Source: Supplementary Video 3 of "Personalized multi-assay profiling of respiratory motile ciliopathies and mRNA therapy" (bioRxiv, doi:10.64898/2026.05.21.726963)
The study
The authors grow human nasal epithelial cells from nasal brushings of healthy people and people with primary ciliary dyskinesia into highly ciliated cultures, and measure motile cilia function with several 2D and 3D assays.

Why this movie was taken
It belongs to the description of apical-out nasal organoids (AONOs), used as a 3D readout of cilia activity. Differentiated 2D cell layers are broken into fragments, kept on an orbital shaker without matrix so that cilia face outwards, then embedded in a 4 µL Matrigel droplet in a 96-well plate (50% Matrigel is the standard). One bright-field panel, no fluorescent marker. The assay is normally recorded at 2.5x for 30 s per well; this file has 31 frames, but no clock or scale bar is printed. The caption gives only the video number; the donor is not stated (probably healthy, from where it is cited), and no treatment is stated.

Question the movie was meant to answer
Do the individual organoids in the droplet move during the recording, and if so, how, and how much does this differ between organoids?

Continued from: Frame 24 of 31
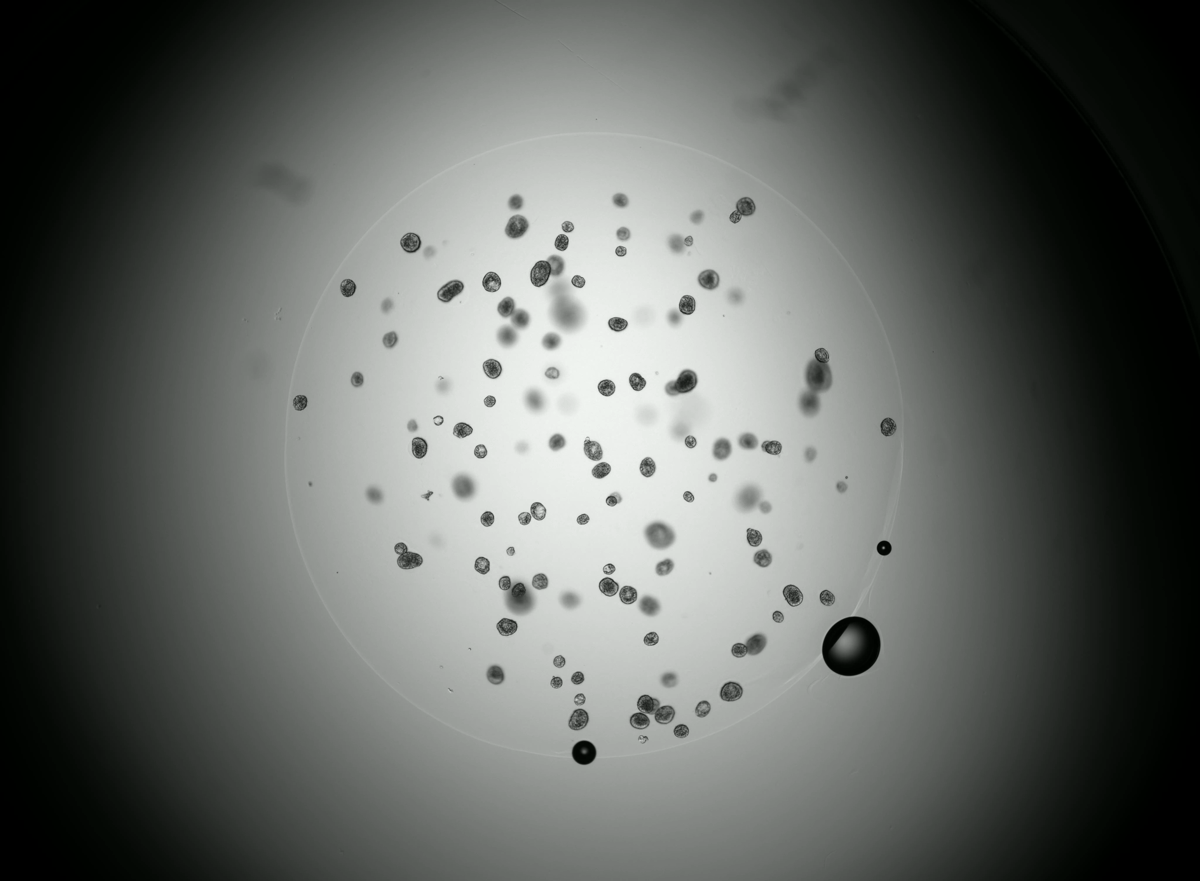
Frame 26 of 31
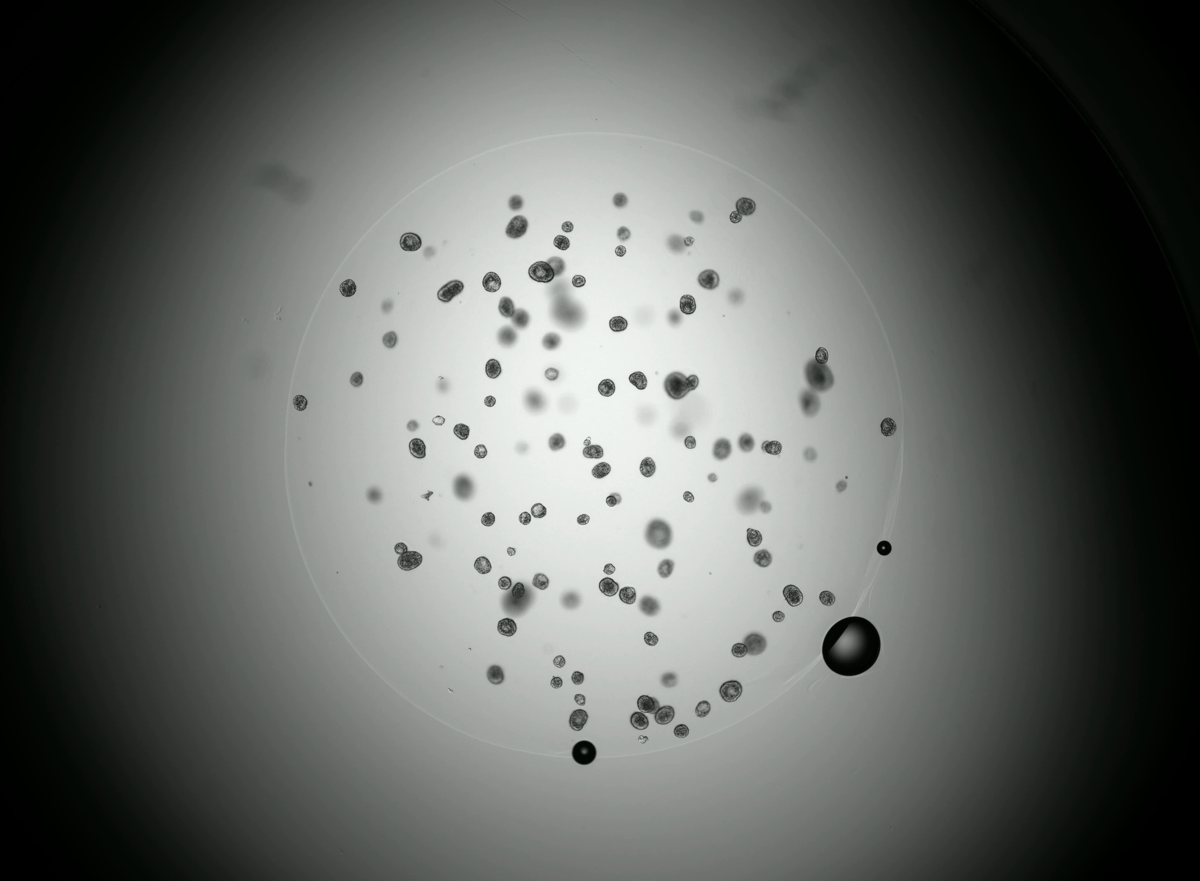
The cilia bring the two-lobed organoid right of the droplet's centre back to its four-frame pose. Its large lobe passes across a blurred bulge, then the small lobe emerges at the upper right with the waist exposed again. The rhythm persists late in the recording, so I see no sign that ciliary drive is failing.

The organoid beside the tiny body near the centre rolls from steep to level, and the blurred one near the large bubble becomes round on schedule. The touching pair's larger member loses its indentation and tilts upward, continuing its slow turn.

The pale-centred organoid below the centre is now more upright instead of repeating its tilted oval, so simple two-frame alternation no longer fits. At the right, the small organoid above the large blurred one goes from tilted through rounder to upright, while the large one swings more gradually; their rhythms differ although they overlap. With the elongated organoid still fixed beside active neighbours, this favours local control of each body over coupling through the gel. The small oval at the lower right has by now swung to a different face from the one it held for most of the recording.

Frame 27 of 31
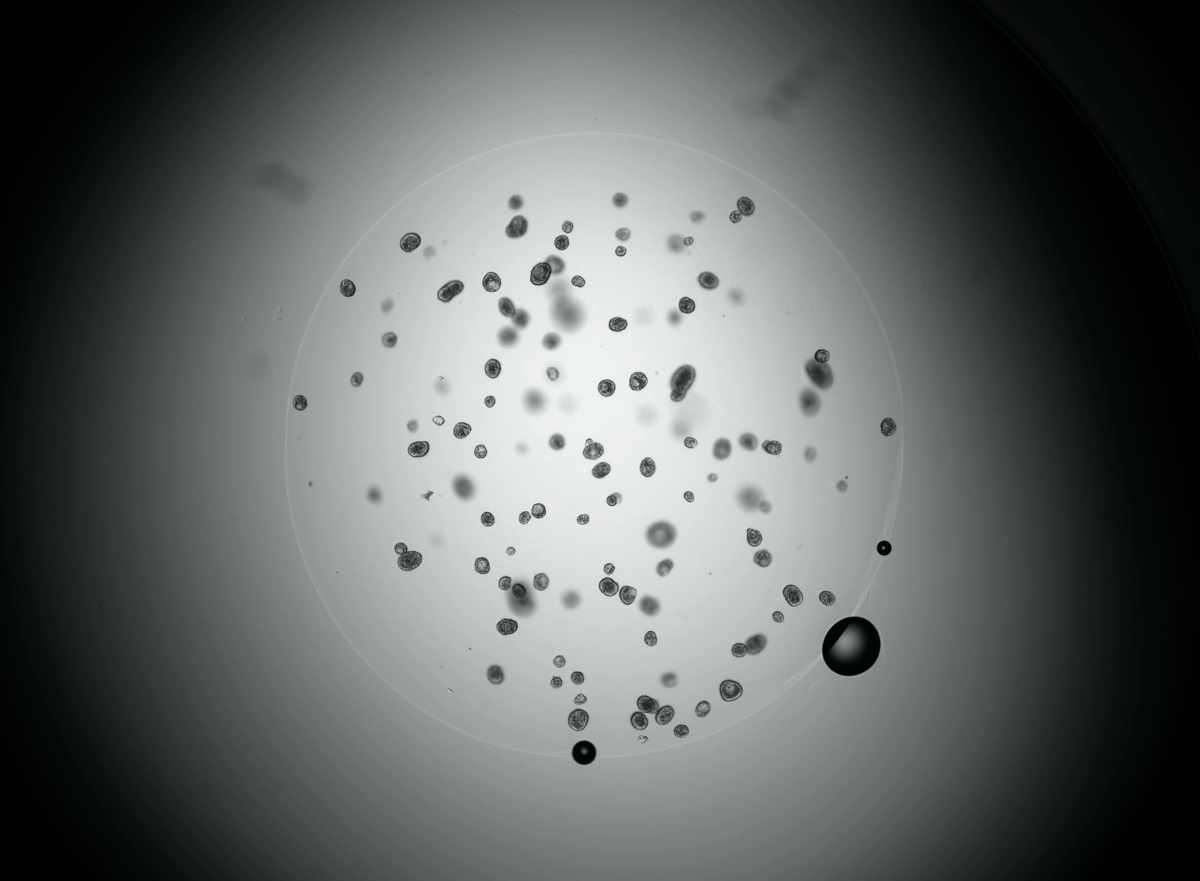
The cilia swing the two-lobed organoid right of the droplet's centre into its predicted pose: its small lobe drops from the upper right to below the large one, whose long axis steepens with it, as four and eight frames ago. This repeatability late in the recording still favours a fixed ciliary pattern on one rigid body.

Its neighbour to the left goes from an indented outline to nearly round, and a rounded organoid at the lower left becomes a level oval. These opposite changes fit uneven bodies tumbling, not epithelia contracting. The large oval near the top turns from near level to steep, and the pale-centred organoid below the centre from upright to a wide ring. The small organoid above the large blurred one at the right becomes rounder as it keeps turning.

The touching pair's larger member changes only a few degrees, in keeping with its slow turn. The elongated organoid holds its long axis and also the pattern inside it, so it is not spinning about that axis. It still need not be immotile: healthy nasal spheroids can beat their cilia without rotating [PMC5364668].

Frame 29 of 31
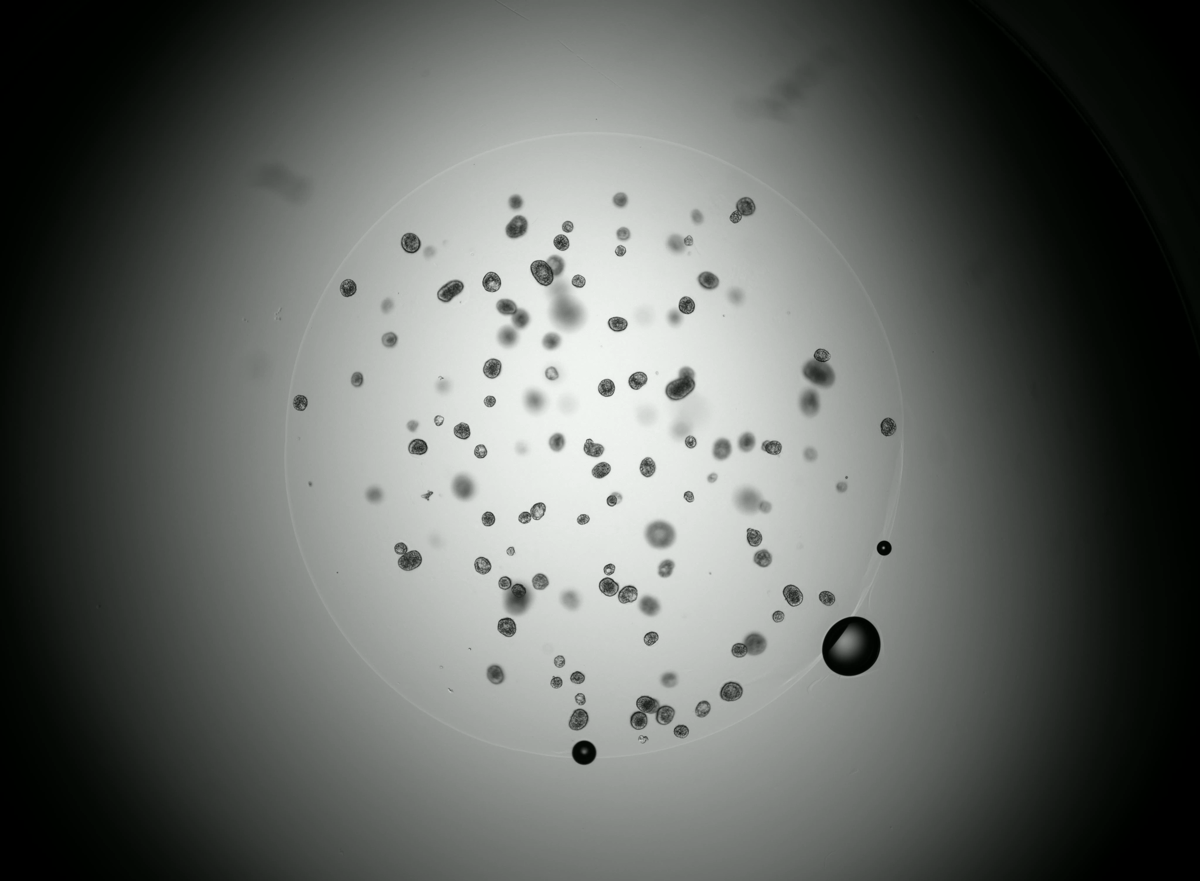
The cilia carry the two-lobed organoid right of the droplet's centre through the second half of its four-frame cycle. Its small lobe swings to the lower left and blurs, then appears as a blurred bulge beyond the sharp large lobe, the compact pose seen four frames ago. So the drive and oblique axis still hold close to the end.

The large oval near the top goes from leaning one way, through nearly level, to leaning steeply the opposite way. The second swing is clearly larger than the first, and its outline changes length, so this is not a simple turn in the image plane. An oblique or wandering axis would explain it, and no single period can be read from it.

The large blurred organoid at the lower left also passes through three orientations, while the pale-centred one narrows and widens again. The small oval at the lower right, which swung to a new face around frames 20 to 26, is now nearly settled in it. The elongated organoid still holds its long axis, so net rotation remains organoid-specific.

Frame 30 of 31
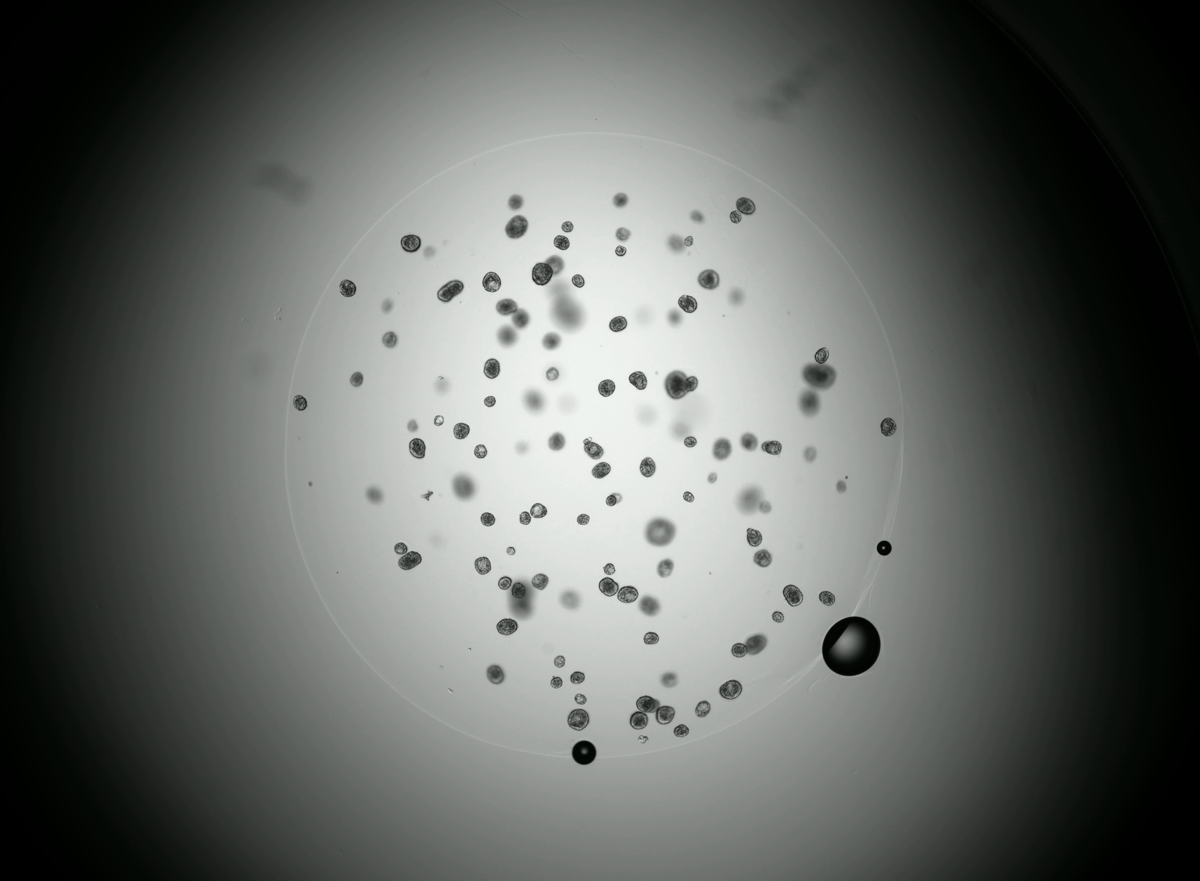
The cilia return the two-lobed organoid right of the droplet's centre to its four-frame pose. Its small lobe moves from behind the sharp large lobe out to the right, exposing the waist, so torque and rotation axis look almost unchanged one frame before the end.

The large oval near the top becomes shorter and rounder instead of swinging to another equally long tilt, so it is probably tipping through depth as well.

The blurred organoid near the large bubble goes from round to a narrow, tilted oval, on schedule. At the right, the large blurred organoid swings level while the small one above it turns upright, and the large blurred one at the lower left goes from round to upright. The touching pair's larger member narrows and shows its indented side again, returning to the pose it held in frame 10. A full cycle of about twenty frames therefore fits, some five times slower than the two-lobed organoid. The elongated organoid still holds its long axis.

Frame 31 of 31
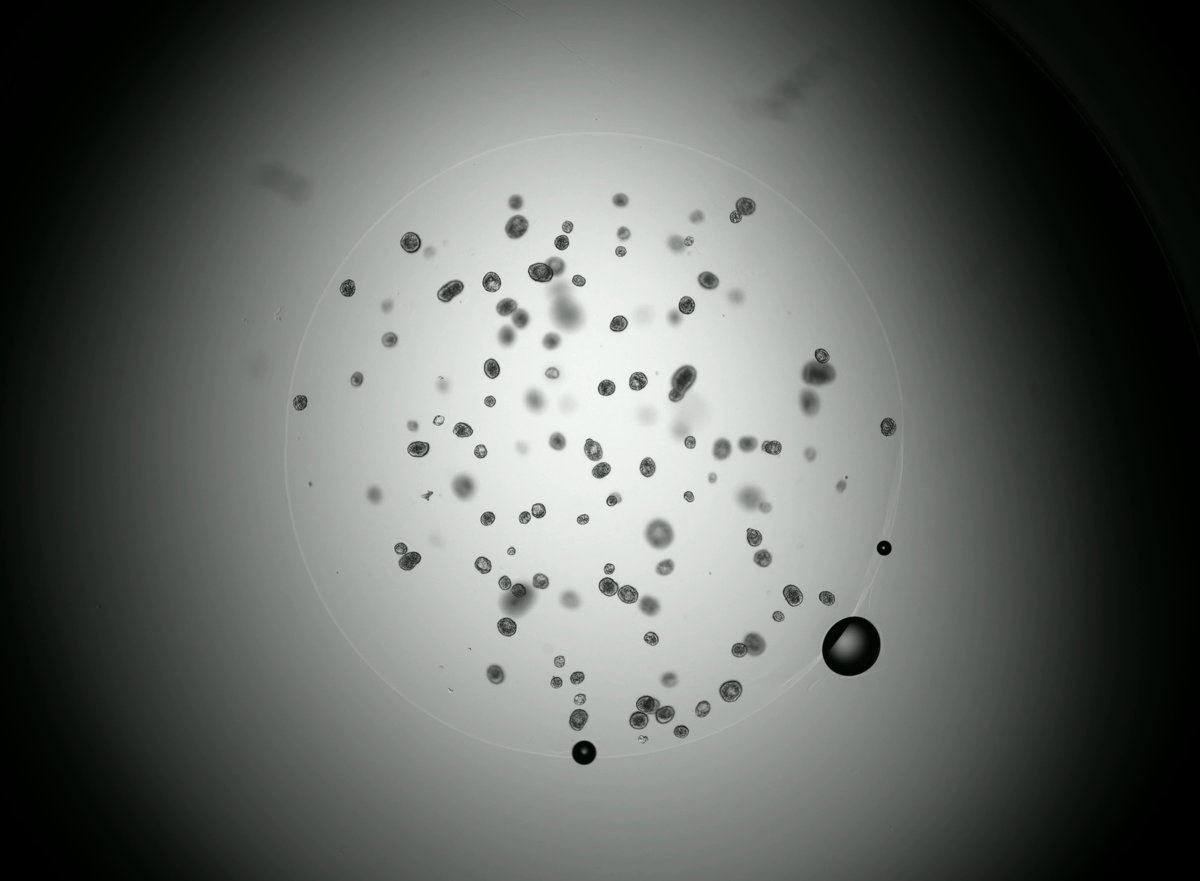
The cilia are still turning the organoids in the last interval, and nowhere do I see drive failing or an organoid leaving its pocket. The two-lobed one right of the droplet's centre swings its small lobe from the right to below the large lobe, with both lobes sharp; since frame 4 it has advanced by close to a quarter-turn in every interval. The large oval near the top opens from round to a level oval, supporting tipping through depth, and the large blurred one at the lower left goes from upright to tilted.

The blurred organoid near the large bubble looks rounder than the level view that opened its rhythm, because that view has drifted a little with each cycle: its repeat is close to three frames, not exactly three.

The touching pair's larger member keeps turning slowly, now as it looked in frame 12. The elongated organoid holds its long axis and inner pattern to the end, as do about a dozen of some sixty organoids in focus, while most of the others clearly reorient. Motion here is therefore mostly rotation in place, differing between organoids. Each one's net ciliary torque, shape and gel grip probably set it, so slow rotation alone cannot diagnose weak cilia.

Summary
Apical-out nasal organoids are closed epithelia whose motile cilia should face the gel. Dynein-driven beating moves mucus over fixed tissue in the nose; here the reaction force probably turns the loose organoid, while Matrigel keeps it from travelling. Cilia are not resolved, so their role is inferred.

By frame 2 many organoids had reoriented, with centres nearly fixed and the droplet edge and bubbles still. Turning continued to frame 31 without slowing. The two-lobed organoid right of centre turned about once every 3.8 frames, repeating the waist between its lobes and its tipping through depth, as a rigid body under steady torque would. Others had rhythms from about two frames upward, or tumbled less regularly. The larger member of the touching pair at the lower left turned slowly throughout, with a cycle near twenty frames. A small oval at the lower right hardly changed until about frame 19, swung to a new face, then nearly settled. The elongated organoid at the upper left kept its long axis and inner pattern throughout.

The first three intervals look about half as long as the rest, because unlinked organoids changed their apparent rhythm together at frame 4 to 5. If the file spans 30 seconds, later frames are about one second apart and the two-lobed organoid turned in roughly four seconds.

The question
The movie answers most of this. Individual organoids do move, mainly by rotating or tumbling in place: of some sixty in focus, about 46 clearly reorient and about a dozen keep both outline and inner pattern. Frames 9, 19, 24 and 31 show the two-lobed organoid in different poses around the same place, while the elongated one is unchanged. The differences are large, from no turn at all, through about twenty frames per cycle, to four or fewer. True speeds of the fastest remain uncertain: some organoids that look still after frame 5, such as the knobbed one at the right, may make about a whole turn between frames. Out-of-focus bodies are harder to judge, and no clock or scale bar is printed. Without a known donor or comparison group, it cannot show whether ciliary function is normal.

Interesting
First, the two-lobed organoid kept nearly the same axis and rate to the end. Its ciliary beat directions may be fixed relative to the tissue. I am confident of the repeat, less of the cause. High-speed imaging, then staining basal feet in the same organoid, would test it.

Second, this lopsided body swept its small lobe around without leaving its place. It may sit in a fluid- or mucus-filled pocket, or the gel may yield. This is a guess, as no pocket is resolved; in another preparation, rotating healthy nasal spheroids were usually surrounded by mucus [PMC5364668]. Fluorescent beads in the gel and a mucin stain would distinguish these, as would varying Matrigel concentration.

Third, the elongated organoid and several others stayed fixed beside turning ones. Their ciliary forces may cancel, their grip may be tight, or their cilia may be few or weak; spin about the long axis is unlikely, because the inner pattern does not change. Some healthy nasal spheroids also beat without rotating [PMC5364668]. Imaging cilia at high magnification, then releasing these organoids from the gel, would separate the causes.

